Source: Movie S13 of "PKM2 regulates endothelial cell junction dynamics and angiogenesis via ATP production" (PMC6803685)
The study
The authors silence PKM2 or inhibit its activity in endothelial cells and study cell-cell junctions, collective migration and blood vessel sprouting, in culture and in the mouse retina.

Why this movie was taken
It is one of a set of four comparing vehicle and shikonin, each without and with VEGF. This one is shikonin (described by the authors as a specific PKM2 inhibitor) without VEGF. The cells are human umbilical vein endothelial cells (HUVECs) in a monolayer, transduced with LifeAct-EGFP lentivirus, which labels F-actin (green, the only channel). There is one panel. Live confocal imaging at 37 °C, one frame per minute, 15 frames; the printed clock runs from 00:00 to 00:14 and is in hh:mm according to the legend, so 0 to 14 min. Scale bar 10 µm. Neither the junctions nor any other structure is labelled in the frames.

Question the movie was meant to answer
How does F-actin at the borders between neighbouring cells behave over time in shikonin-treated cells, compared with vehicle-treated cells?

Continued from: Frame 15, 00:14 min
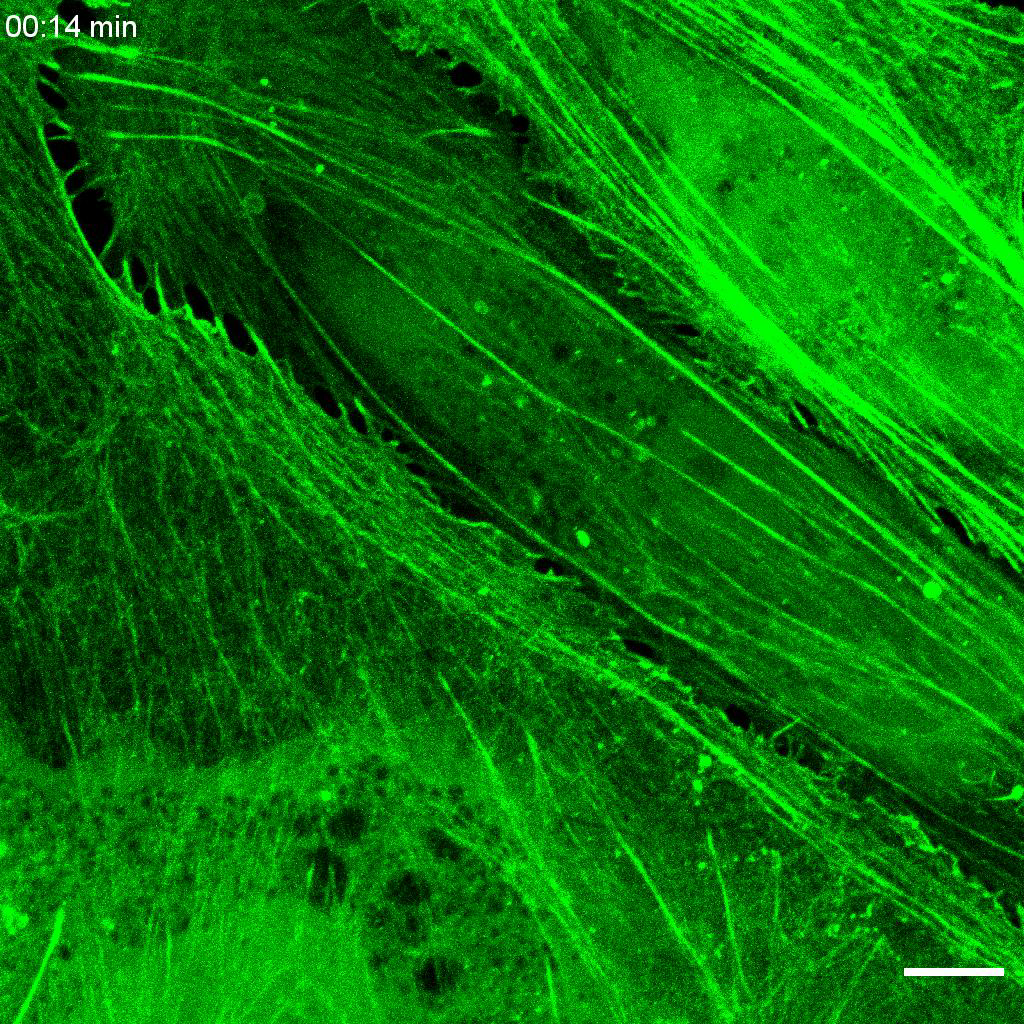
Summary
Endothelial neighbours hold together through junctions coupled to F-actin: branched actin pushes membrane over contacts while stress fibres pull on them. Here that border actin remodels within one to two minutes, on a scaffold of stress fibres that shift sideways by only about 1 µm in 14 min. At 0 min a dense, spiky ruffle projects over the elongated cell's lower border, probably from the neighbour below. It is dismantled by 3 min, and F-actin-poor spaces appear or enlarge there by 4 min. New actin bursts at 5, 7 and 10 min each disperse within a minute or two. The 7 min strand roughly halves the gap beside it, which partly recovers at 8 min, and the closure of one small space at 10 min reverses by 11–12 min. The most consistent change is at the cell's tip: its openings, already present at 0 min, widen from about 8 to 33 µm² in total by 12 min, then stop. Thin bridges span them, probably retraction fibres. Loops on the upper border become finer spikes, and further along small spaces round up. Overall, contacts shift from dense ruffles toward thin bridges, probably under sustained tension. Focus drift may contribute to some fading, but not to the steady widening.

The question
This movie answers the question partly. Under shikonin, border F-actin stays dynamic: ruffles vanish between 0 and 4 min, bursts come and go at 5–12 min, and bridges and spikes rearrange through 14 min. Assembly is small, brief and local, and lasting closure of the larger openings is not seen. Junction-associated intermittent lamellipodia normally overlap the neighbour, make new VE-cadherin adhesions and close gaps (PMC7815704); the bursts here look like small, short versions, too weak to seal the border. The authors' vehicle recording does not make a simple contrast. It also shows lasting oval gaps at one border, and its broad actin patch at 12–13 min collapses by 14 min. The authors describe diminished dynamics and fewer such lamellipodia with shikonin, but one field of each does not show that clearly. Their shikonin-plus-VEGF recording shows the same cells, apparently later: broad ruffles arise at about 6–8 min and most persist to 14 min, far larger than any here. So the actin machinery was not blocked; without VEGF it was little used. The darkest spaces have almost no signal, like open gaps, but without a junction marker or a pre-drug recording neither true gaps nor a shikonin cause is proven.

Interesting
1. F-actin-rich bodies in the elongated cell move inward from both ends, some by about 3–4 µm in 14 min, while the main stress fibres shift less. A gap on the upper border drifts about 5 µm toward the tip. This suggests cortical actin flow or lengthwise contraction. The motion is clear, its cause uncertain. Track bodies in z-stacks with and without a myosin inhibitor.

2. The widest openings lie at the tip, facing a continuous actin arc that is probably the neighbour's edge. Stress-fibre ends there may concentrate pull while bridges keep adhesion. The fourfold widening is measured, the mechanism a guess. Image VE-cadherin in mosaically labelled cells and cut single fibres by laser.

3. The neighbour gathers F-actin puncta behind the lower border. Around the bridged row they are fewest at 4–5 min, more than double by 10–11 min and stay numerous to 14 min, although individual clusters form and disperse within minutes. These could mark endocytosis, possibly of junction proteins, or adhesions or small ruffles. I am unsure; co-image clathrin, VE-cadherin and paxillin.

